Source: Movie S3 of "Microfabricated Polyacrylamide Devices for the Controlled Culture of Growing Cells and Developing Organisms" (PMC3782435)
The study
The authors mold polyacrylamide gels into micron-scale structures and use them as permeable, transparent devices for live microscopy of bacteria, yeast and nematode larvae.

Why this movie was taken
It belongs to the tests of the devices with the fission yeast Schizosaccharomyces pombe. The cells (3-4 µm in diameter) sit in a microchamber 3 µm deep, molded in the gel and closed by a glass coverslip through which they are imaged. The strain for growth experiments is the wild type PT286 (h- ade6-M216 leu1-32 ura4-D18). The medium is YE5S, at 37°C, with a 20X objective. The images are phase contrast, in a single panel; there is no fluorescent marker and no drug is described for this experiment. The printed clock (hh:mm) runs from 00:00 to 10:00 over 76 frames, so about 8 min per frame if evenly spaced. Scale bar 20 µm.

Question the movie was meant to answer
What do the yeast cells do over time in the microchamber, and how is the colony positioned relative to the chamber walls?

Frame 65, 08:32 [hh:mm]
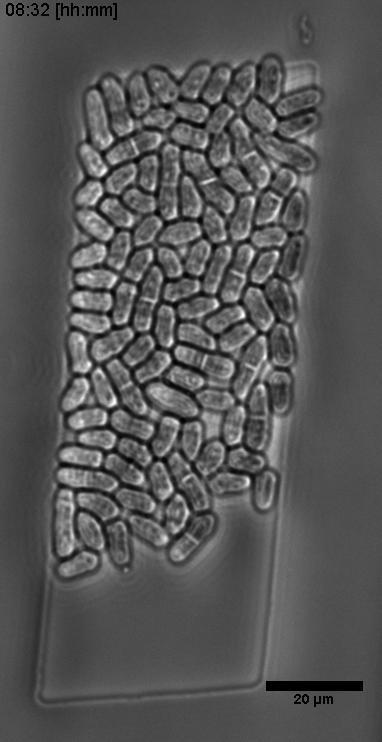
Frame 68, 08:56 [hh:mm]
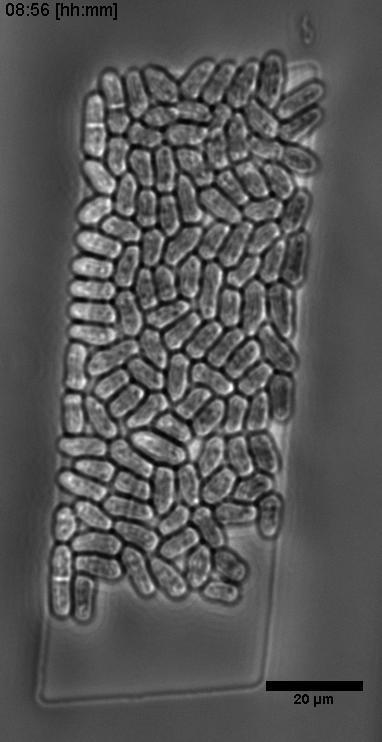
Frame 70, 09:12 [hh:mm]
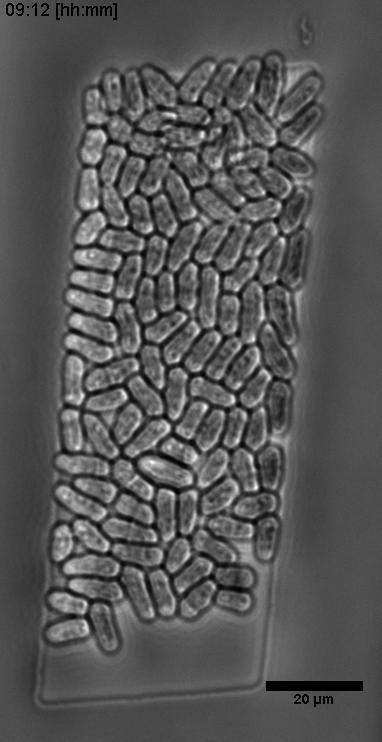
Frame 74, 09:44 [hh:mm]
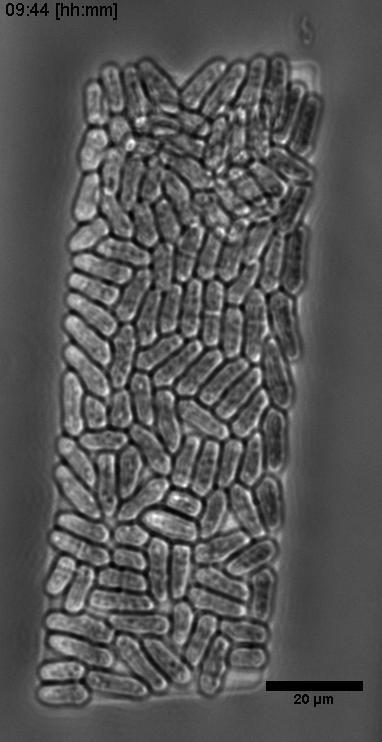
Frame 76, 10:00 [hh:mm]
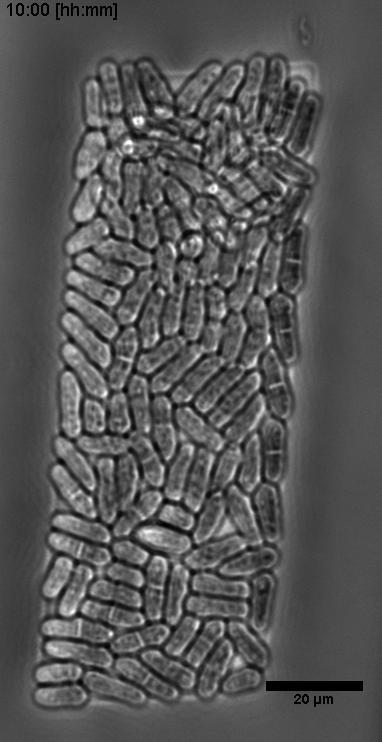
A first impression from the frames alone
The single layer fails at the closed end while open space still lies ahead of the front. Overlapping outlines appear by 09:04-09:12, about half an hour before the front contacts the last wall, and then spread. Lateral space was therefore available to the colony but not usable by these cells. An inferred explanation is that wall and gel friction accumulates along the column until lifting the gel costs less than pushing the column. That predicts a critical column length, not a critical filling fraction. The overlap also follows the fourth division burst and develops mainly during elongation.

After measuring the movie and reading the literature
Yeast sheet piles up before chamber is full
In one shallow gel chamber, a growing single layer of fission yeast began to overlap near the closed end where it started while open space still lay ahead of its far edge; the cause was not tested.

The proposed cause, drag adding up along a column until a critical length is reached, cannot be tested in this material: there is one walled yeast chamber, of one size, with no depth or force measurement. What can be said concerns that single colony.

The observation holds in 1 of 1 chamber. Fission yeast grow from one corner as a single layer. Crossing outlines are plain by frames 69-70, about 5-20 µm from the starting wall and right of centre, and spread afterwards. Doubtful, partly reversible overlaps occur from frame 65. The colony then covers 79-87% of the chamber, and its leading cells reach the far wall only at frames 72-73. A full chamber therefore did not start the overlap, though it may have helped it spread.

Movement of the cells gives partial support for a local stall. Stretching of the first 36 µm falls from 3.8% to 1.9% per frame around onset, with 5 of 6 late frames below the earlier median. Against the nearest matching growth window the evidence ranges from p = 0.03 to 0.08, depending on the frames chosen. The region ahead shows no fall, but its earlier values are so noisy that a true contrast is not established: closed-end stretching is the lower in 4 of 6 late frames and in 6 of 13 earlier ones. Some cells near the wall look longer over time, by eye only, so reduced growth there is not excluded as a contribution.

Friction along the column remains the most plausible account, because the overlap is near the closed end and comes late. Several things speak against leaving it there. The first site is off the wall and on the right, the right half stretched less even before overlap, small gaps stay open beside overlapping cells, and the molded chambers in Figure S2 look unevenly shaded, which may mean an uneven roof. A local weak spot could have set the place and perhaps the time.

The source paper says experiments were stopped when a second layer formed, and Figure 4B at 570 min shows the patch with a gap still open, without comment. The mechanism is in print for bacteria, including a chain held at one end with a critical length (PMC4208374) and friction-driven lifting at the colony centre (PMC3498271). What is left as new is one example in yeast in a walled chamber. Figure S2 shows that chambers of many lengths can be made; depth imaging across them would decide.

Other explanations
1. Local roof or gel weakness, or uneven chamber depth, in the upper right (about 25% as main cause, more as trigger). For: asymmetric first site, off the wall; lower stretching on the right before overlap. Figure S2B shows shaded, not uniform, molded gel chambers, which may mean the roof is not flat (inference). Against: gives no reason for onset only once the column is about 100 µm long. This is one of the finding's own refuting conditions and is not excluded.
2. Thick cells under a shallow roof (3-4 µm cells, 3 µm chamber) plus the division burst (about 10%). For: transient overlaps at 65-66. Against: division occurred throughout the colony, persistent overlap only near the closed end.
3. Compression by a full chamber: excluded as the cause of onset; probably adds to spread in frames 73-76.
4. Focus, tilt or compression artefact (<5%): outlines cross while neighbours and distal cells stay sharp.
5. Slower growth or death at the closed end: could by itself explain the reduced stretching, but not overlap. Bright round bodies appear only at frames 73-76. Not excluded as a contribution, since single-cell growth was not measured.

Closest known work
Nearest, opened: PMC4208374. E. coli between glass and agarose invade the gel near the colony centre, visible area growth then falls, and accumulated friction is the modelled cause; it includes a chain fixed at x=0 with maximal force on the first cell and a critical chain length. Same: the whole mechanism the first reader proposed. Different: bacteria, free round colonies, agarose, depth imaging.
Opened: PMC3498271. E. coli on agar; friction accumulates with cell number until centre cells are pushed up.
Not opened, abstracts only: PMC6411370, PMC12106844, PMC9653230.
Left as new: one example in fission yeast, in a walled gel chamber with a one-sided column. Ten searches gave no such case, which is weak evidence of absence.

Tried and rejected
Dark-gap and fine-texture indices failed to separate visibly overlapped regions. The first template matching was clipped at 16 px and redone. Registration on static marks lost lock when cells came near. The claim that the distal part keeps stretching while the closed end stalls was weakened by the frame-by-frame test (4 of 6 frames). The bright spindle-shaped mid-chamber cell was not counted as overlap. Cell counts and single-cell elongation were not measured.

